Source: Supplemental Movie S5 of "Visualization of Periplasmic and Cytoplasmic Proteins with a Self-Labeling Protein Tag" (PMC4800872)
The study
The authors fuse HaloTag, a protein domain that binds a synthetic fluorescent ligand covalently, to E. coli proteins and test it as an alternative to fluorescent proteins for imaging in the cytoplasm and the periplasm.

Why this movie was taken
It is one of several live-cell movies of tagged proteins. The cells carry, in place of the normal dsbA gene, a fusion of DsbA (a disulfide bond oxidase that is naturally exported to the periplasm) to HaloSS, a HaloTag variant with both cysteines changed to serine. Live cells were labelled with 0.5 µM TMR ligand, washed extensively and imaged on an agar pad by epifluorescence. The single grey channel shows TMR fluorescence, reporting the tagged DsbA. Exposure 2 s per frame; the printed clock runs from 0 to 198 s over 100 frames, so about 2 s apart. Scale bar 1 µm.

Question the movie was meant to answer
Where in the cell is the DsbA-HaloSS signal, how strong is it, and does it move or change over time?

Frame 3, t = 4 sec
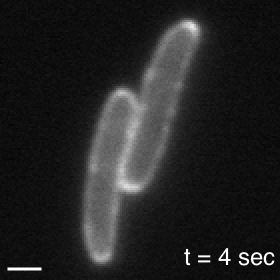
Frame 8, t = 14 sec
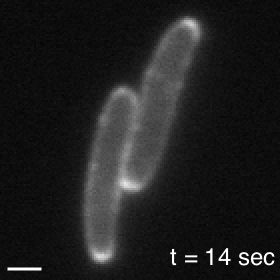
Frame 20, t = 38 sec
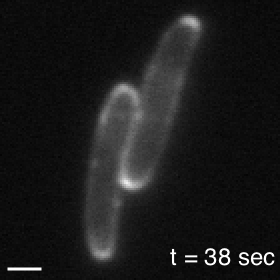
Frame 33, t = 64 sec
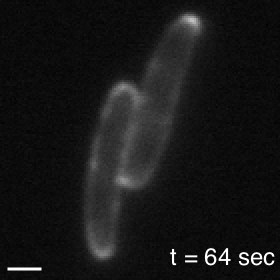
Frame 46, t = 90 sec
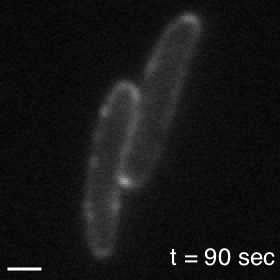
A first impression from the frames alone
One flank site holds a focus for more than two and a half minutes, then loses it abruptly. Seen: a focus recurs at nearly the same envelope site from 2 s to about 164 s. From about 88 s its brightness is almost flat while the cells lose almost half their signal, and it disappears within about 4 s. Established: a soluble periplasmic protein should blur over micrometres in a 2 s exposure, and a flat level followed by abrupt loss is typical of one or a few fluorophores. Inference: single fusion molecules are immobilized there, perhaps on a cell-wall-linked or outer-membrane structure, a substrate, DsbB, or a Sec channel jammed by a prematurely folded tag. The early flare (16 to 18 s) and the 0.2 µm excursion at 44 to 54 s suggest that more than one molecule used the site. This was not expected for soluble DsbA.

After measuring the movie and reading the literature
A fixed spot in the bacterial cell envelope
In one live E. coli cell, most of a tagged protein that should wander freely between the two membranes is blurred by motion, but a little of the glow stays parked at a point on the cell's side for about 100 seconds, then dims and leaves that point within a few seconds.

The decisive tests are missing: no untagged cells at 2 s exposure, no exported tag alone, no dsbB or active-site mutant. What holds the focus is therefore untested, and the full pattern was counted once, at 1 site in 1 of 2 cells of 1 movie.

DsbA is a soluble periplasmic enzyme, so a freely diffusing fusion should smear along the envelope during 2 s. Most of the signal does. One point on the free flank of the lower cell does not. It is a vertical line in the kymograph to about frame 84. In frames 50-83 a strong spot is present in 34 of 34 frames, with 23 nm axial scatter and a nearly flat mean-square displacement to 40 s. Its strength changes by -7% (-16 to +5) while the cell loses 29%. A second measure, aperture contrast, agrees from frame 45 but is not decisive from frame 50.

Three parts of the first reading fail or shrink. Before frame 31 the position wanders over 0.3 µm, so strict immobility lasts about 105 s rather than more than two and a half minutes. The ending is not a clean switch-off: the focus dims and shifts over frames 84-86, and spots of comparable strength return nearby in frames 89, 91 and 100. Release fits as well as bleaching; the summed flank signal cannot tell them apart. And it is not singular: a second fixed focus about 1.4 µm away, moving independently, rules out drift but fades gradually.

The best account is one to a few labelled fusion molecules held at an envelope point. For it, the TMR gel shows only full-length fusion, and others saw virtually no TMR in wild-type cells. Against it, TMR's short on-state in tracking work makes one unbroken emitter doubtful, and the gradual fading of the second site suits a small aggregate. Nonspecific dye stays open because the published control is one dark panel. Nothing here points to DsbB, a substrate, the Sec channel or the wall.

The paper reports moving dim foci, not fixed ones. S1 and S2 are too short and bright to test repetition. The nearest opened work, RecB-HaloTag with TMR, shows similar spots in fixed cells, and MutS-Halo has an immobile state in live cells. What remains new is a long-held focus of a tagged soluble periplasmic protein: a modest lead.

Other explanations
1. Small aggregate or oligomer of the fusion. For: higher early contrast (20.2 in frames 31-43, then 13.1), gradual fading of site 2, and the paper's statement that HaloTag is not truly monomeric. Against: flat level from frame 45. About 0.18.
2. Nonspecific TMR in the envelope or a dye particle outside. For: the negative control is one dark panel, not at a stated 2 s exposure, and could hide single dyes. Against: 'nonspecific labeling was very low'; PMC6536506 saw virtually no signal in wild type plus TMR. About 0.18.
3. Static geometry plus drift. Against: free flank, site leaves while the outline remains, two sites move independently; sample shift is mainly in the first 20-30 frames. Under 0.03.
4. Chance recurrence of moving molecules. Against: 34/34 frames, 23 nm SD. It may explain part of the earlier, wandering phase. Under 0.02 for frames 50-83.
5. The ending, bleaching versus release: undecided. Summed flank signal 1281, 1161, 1044, 1170 with SD 47-260 shows no clear step.

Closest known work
Nearest opened: PMC6536506 (passages), E. coli RecB-HaloTag with TMR by epifluorescence; single spots bleach in one step and wild type plus TMR is virtually dark. Same tag, dye and spot type; it is cytoplasmic and fixed cells, so the immobility is chemical.
PMC11301680 (passages): MutS-Halo-TMR in live E. coli has immobile, slow and fast states. Same idea of an immobile class; cytoplasmic and DNA-bound.
PMC4800872 (source, opened): same movie, reports moving foci only.
PMC8386657 (abstract only): DsbA associates with substrates during and after translocation; in vitro.
Left as new: a long-held fixed focus of a tagged soluble periplasmic protein in one live cell. Ten searches found no live dwell measurement of DsbA; the search covers titles and abstracts of open papers only.

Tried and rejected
Drift and static geometry. Clean single-step bleaching: not established. A comparison with S1/S2: uninformative. Counting all recurrent positions from the low-threshold search: rejected, since poles, the contact zone and passing spots also give long runs. First drift script failed on a function argument and was replaced by edge measurements. Saturation: the site is well below 255 after the first frames.

